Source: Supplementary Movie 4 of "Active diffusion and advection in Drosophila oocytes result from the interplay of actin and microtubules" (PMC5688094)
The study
The authors film living Drosophila egg chambers at mid-oogenesis (stage 9) and use image analysis (differential dynamic microscopy and particle image velocimetry) to measure how vesicles and the cytoplasmic actin filament network move in the oocyte, under drug treatments and in different genotypes.

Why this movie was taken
It belongs to the test of whether motion in the oocyte cytoplasm needs ATP. Dissected ovaries were treated for 5.5 min with sodium azide and 2-deoxy-D-glucose to deplete ATP, then washed and imaged in halocarbon oil. Left panel: UTRN.GFP, a GFP-tagged actin-binding domain of human Utrophin that labels F-actin but not actin monomers (shown in white). Right panel: DIC of the same egg chamber at the same time, showing unlabelled vesicles. Single confocal plane. The printed clock runs from 0 to 509.6 s over 50 frames, about 10.4 s apart (the supplement says 10.2 s). No scale bar in the frames.

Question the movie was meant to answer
How do F-actin and vesicles in the oocyte behave over time after ATP depletion?

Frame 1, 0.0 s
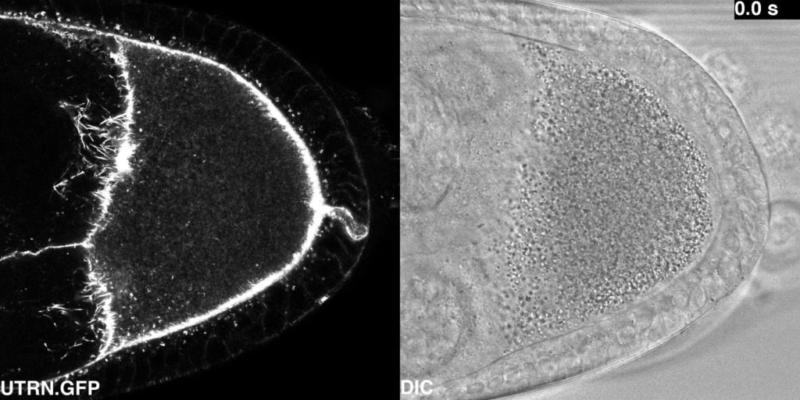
The oocyte fills the posterior end of this stage 9 egg chamber, with nurse cells to its anterior and a follicular epithelium around it. UTRN.GFP marks a dense F-actin cortex, with short filaments projecting inward, and spiky bundles reaching into the nurse cells from their border with the oocyte. The follicle cells are dim, probably because the reporter is expressed mainly in the germline. DIC shows ooplasm packed with vesicles, the coarser ones near the cortex and anterior margin; many are probably yolk granules, since yolk is taken up by endocytosis at this stage.

In other work, Cappuccino and Spire assemble a cytoplasmic actin mesh, while kinesin moving on microtubules drives slow streaming. Kinesin and myosin motors and filament turnover all use ATP, so depleting it tests how much motion is active and how much is thermal.

Here the cortex and nurse-cell bundles remain intact after azide and deoxyglucose, so the treatment has not dismantled stable F-actin. Inside the oocyte, UTRN.GFP gives only a faint, finely grained signal with scattered puncta and few resolvable filaments; this could be a fine mesh, a weakened one, or partly unbound probe. One frame cannot show whether anything moves. The drugs have been washed out, so ATP may recover during imaging.

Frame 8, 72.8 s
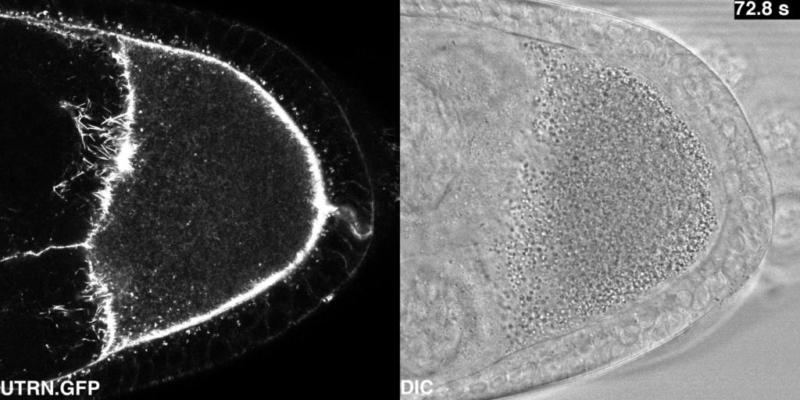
Transport inside the oocyte is nearly arrested, as expected if the motors and actin turnover lack ATP. About four in five UTRN.GFP puncta can be found again after 73 s with the same neighbours, so they are real F-actin structures caught in something that barely flows or remodels. The vesicles also keep their arrangement. In untreated stage 9 oocytes, kinesin-driven flows average about 15 nm/s [PMC4580948], enough to carry and mix cytoplasm over about a micron in this time. No such stream is evident, although small thermal jiggling could escape this sampling.

What does move is the egg chamber as a whole. The posterior cortex, the vesicles beneath it and the follicular epithelium shift outward together by about 1.5–2% of the oocyte's length, while the anterior ooplasm moves much less, so the ooplasm is stretched along its long axis by about 1.5%. Neighbours keep their order, so this is probably passive deformation rather than transport. Without ATP, tightly bound motors may help make the ooplasm gel-like. The F-actin-rich loop spanning the epithelium at the posterior pole, probably outlining polar cells, loses about half its brightness; focal drift explains this better than disassembly, since follicle-cell outlines change too.

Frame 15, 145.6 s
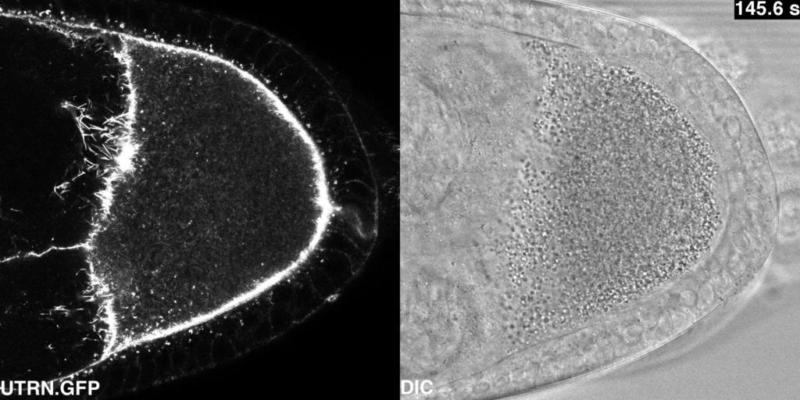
The ooplasm stays arrested for a second interval of about 73 s, so ATP has not visibly recovered enough to restart streaming. A short F-actin streak deep in the oocyte keeps its form and shifts only slightly, and the vesicles along the anterior margin hold their pattern. If filaments were turning over or being mixed by flow, such fine features should have been lost; they are probably locked in a crowded, crosslinked gel. The main nurse-cell bundles are also unchanged.

The egg chamber goes on deforming at nearly the pace of the first interval. The posterior cortex, the vesicles beneath it and the follicular epithelium shift outward together by another 1.5–2% of the oocyte's length. The central streak and the anterior border follow by only a fraction of that, so the ooplasm is stretched a further 1% or so along its long axis. This graded displacement is probably passive: relaxation of a cortex or epithelium that has lost motor tension, flattening, or swelling. The posterior loop has now lost most of its brightness as different follicle-cell outlines appear, which favours focal drift as at least part of the cause of its fading.

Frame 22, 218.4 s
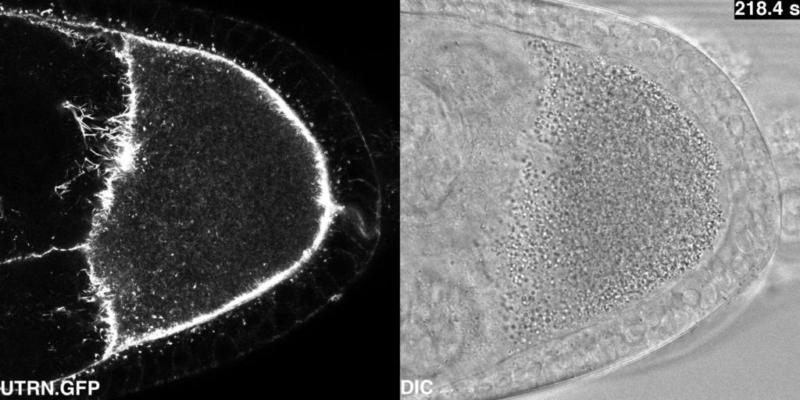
The oocyte remains arrested: nearly four minutes into imaging, neither streaming nor active remodelling of the actin mesh has visibly resumed. Bright UTRN.GFP puncta just inside the anterior border hold their places over the later part of this interval, and the forked nurse-cell bundles keep their shape. The vesicles show no directed stream or swirl, so kinesin-driven transport probably still lacks usable ATP.

Deeper in the ooplasm, some faint actin specks and streaks fade while others emerge gradually nearby. Slow filament turnover could do this, but focal drift is the likelier cause: many vesicles along the anterior margin change from dark to bright-centred in DIC without changing their overall arrangement, and the follicle-cell fold at the posterior pole also changes its outline. The posterior end creeps outward a little more, again probably through passive relaxation or swelling of the chamber. Persistence of a single fine streak is therefore weaker evidence for arrest than the stable pattern of many structures.

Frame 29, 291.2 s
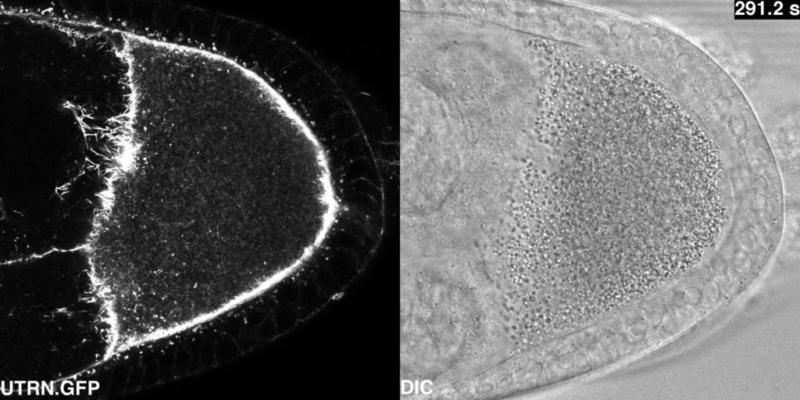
The ooplasm stays arrested almost five minutes into imaging. The vesicles show no stream or swirl, and the fine actin mesh neither coarsens nor clears, so any ATP regained after the wash is still too little to visibly restart transport. The oocyte's short cortical spikes near the posterior pole and the forked nurse-cell bundles also keep their form. Stable bundles can persist without ATP because crosslinkers hold them together, and slowed turnover would help.

The main change is again in the shape of the chamber. The posterior cortex and the epithelium behind it move outward by about 1.5–2% of the oocyte's length, although the ooplasm farther forward is now stretched much less, so the deformation is concentrated toward the posterior pole. The last narrow remnant of the F-actin loop behind the pole fades almost completely, while the small cusp where it met the oocyte remains. The loop spans the epithelium where polar cells are expected [PMC10883949]. A similar structure fades in an untreated chamber filmed the same way, so its loss needs no ATP-dependent cause; a shift of the curved end through the focal plane explains it well.

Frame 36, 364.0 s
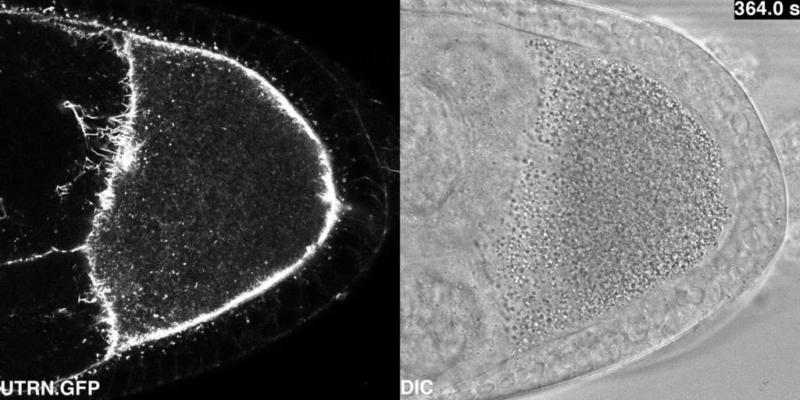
The oocyte remains arrested past six minutes, so ATP still has not recovered enough after the wash to restart visible streaming or mesh remodelling. F-actin puncta clustered just inside the anterior border keep the same arrangement throughout this interval, and the vesicles show no collective flow. Because many neighbouring puncta hold their spacing, this is stronger evidence for a mechanically stable ooplasm than any single streak. It does not exclude small thermal jiggling or slow turnover in the unresolved mesh.

More F-actin puncta become visible, roughly a quarter more than at the start of the interval, chiefly in the anterior half, while older ones stay in place. In the nurse cell, some fine side branches of the forked bundle fade while its main stem sharpens, and the F-actin tuft at the border begins to dim. Continued focal drift probably explains much of this exchange, since DIC vesicle contrast changes too, although slow actin aggregation or limited filament loss is possible. The posterior cortex and epithelium still move outward together, by about 1–1.5% of the oocyte's length, consistent with passive deformation of the chamber rather than resumed transport.

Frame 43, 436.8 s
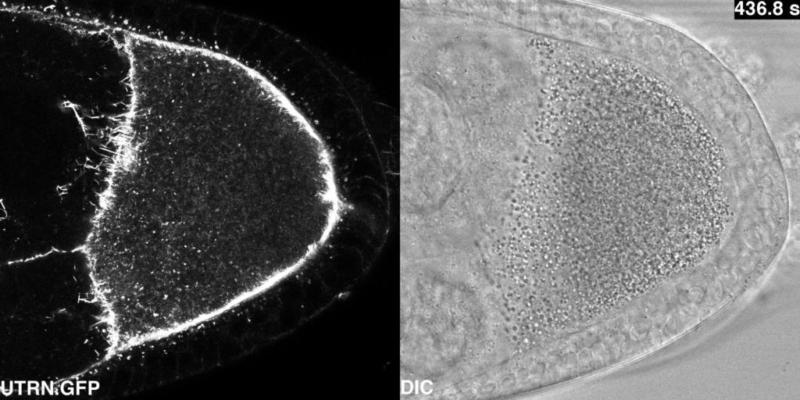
The oocyte is still arrested more than seven minutes into imaging, so any ATP regained since the wash has not visibly restarted streaming or mesh remodelling. An isolated F-actin punctum beneath the lateral cortex, the cluster inside the anterior border and scattered puncta deeper in the ooplasm largely keep their mutual spacing. The vesicles show no collective flow either. Structures near the cortex and deep inside are therefore similarly immobile, as expected if both cargo transport and actin dynamics lack energy, although the unresolved mesh could still jiggle or turn over slowly.

Still more F-actin puncta come into view, about a quarter more than at the start of the interval and now also in the posterior half. They appear among puncta that stay put, so they are not delivered by flow; a moving focal plane or actin aggregation could each reveal them. The dense F-actin tuft at the border with the nurse cells loses brightness, and separate spikes become easier to see within it. Focal drift is the likelier cause than unbundling, since the actin line between two nurse cells also fades at its far end. The posterior cortex and epithelium move outward by about 1% of the oocyte's length, more slowly than before.

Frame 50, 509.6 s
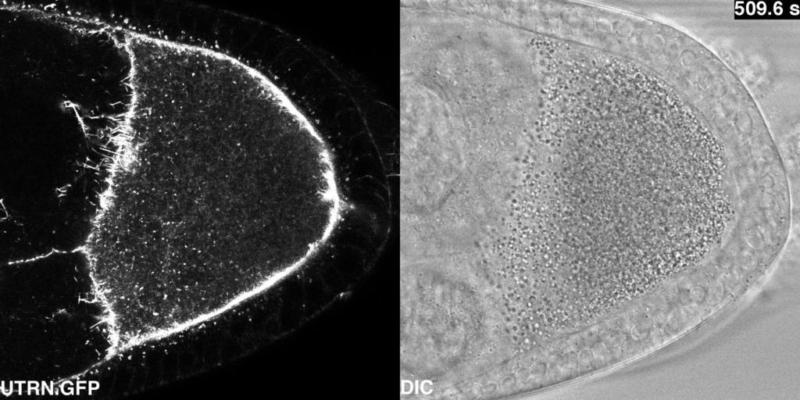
The oocyte stays arrested to the end, about eight and a half minutes after imaging began, with no sign that streaming or actin remodelling restarts after the wash. Most F-actin puncta persist from the start of this interval and keep their spacing, vesicles show no collective flow, and the cortex and nurse-cell spikes hold their form. Straight rows of specks meeting at a right angle deep in the ooplasm probably come from image compression, so the scattered puncta carry the argument. The posterior end now barely creeps outward, by about half a percent of the oocyte's length, and the ooplasm has almost stopped stretching.

Together, the movie fits an ooplasm whose large-scale motion needs ATP, while its stable F-actin bundles persist without it. In an untreated chamber filmed the same way, only about a quarter of ooplasmic puncta can be matched after 73 s and vesicles drift in different directions, so the arrest is not a blind spot of this sampling. The movie cannot separate loss of kinesin or myosin activity from slowed actin turnover or stiffened cytoplasm, nor measure small thermal motion. Without recovery, it also cannot exclude general toxicity.

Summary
In other work on stage 9 oocytes, Cappuccino and Spire build a cytoplasmic F-actin mesh [PMC2034408] while kinesin drives slow flows of about 15 nm/s [PMC4580948]; motors and filament turnover both use ATP. Here the ATP-depleted oocyte is already nearly arrested in the first interval (0–73 s) and stays so to 509.6 s. About four in five UTRN.GFP puncta can be found again after each 73 s, and the vesicles form no stream or swirl. The F-actin cortex and the main nurse-cell bundles persist. The wash brings no visible recovery.

What moves is the chamber's shape. Throughout, the posterior cortex, vesicles and epithelium shift outward together while the anterior moves little. The oocyte section lengthens by about 10% and widens by about 3%; an untreated chamber lengthens by about 1%. The ooplasm stretches fastest before 146 s, the pole keeps advancing until about 364 s, and movement then slows. The authors' caption attributes it to a weakened cortex and the absence of ATP-dependent forces. The actin loop behind the posterior pole, probably around polar cells, fades mostly before 146 s; a similar structure fades in the control, so focal drift is the likely cause.

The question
After ATP depletion, vesicles and resolvable F-actin structures show almost no motion relative to their neighbours for eight and a half minutes, beyond the stretch of the whole chamber, while cortical F-actin remains. In the untreated control movie, only about a quarter of puncta can be matched after 73 s and vesicles drift in varied directions, which makes the arrest convincing. The fine mesh is poorly resolved, so its fluctuations and slow turnover cannot be judged by eye, and thermal jiggling needs the authors' image analysis. With one treated chamber and no recovery, the movies cannot say whether motors, actin turnover or stiffening are responsible, or exclude toxicity.

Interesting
First, detectable ooplasmic F-actin puncta rise roughly three- to fourfold, mostly in the anterior half. ATP loss could favour actin aggregates, as azide induces cofilin–actin rods in other cells [PMC8635511]. Confidence is low: puncta also rise about twofold in the untreated movie, focal drift could reveal new ones, and those rods are not stained by phalloidin. Z-stacks over time, with cofilin staining and untreated controls, would test this.

Second, the nurse-cell tuft dims and some fine branches vanish after about 291 s, while the cortex stays continuous. Bundles might lose filaments faster than the cortex without ATP. Confidence is low: other spikes come into view at the same time, which suggests drift, and the saturated cortex could hide losses. Volumetric imaging and photobleaching of labelled actin in both structures would separate these.

Third, the lengthening is directional. Swelling from failing ion pumps might be expected to widen the oocyte as well, so loss of cortical or epithelial tension fits somewhat better, but flattening and settling in oil remain possible. I am confident of the displacement, not its cause. Measuring chamber volume in three dimensions, with mock-treated controls and myosin inhibition, would help.

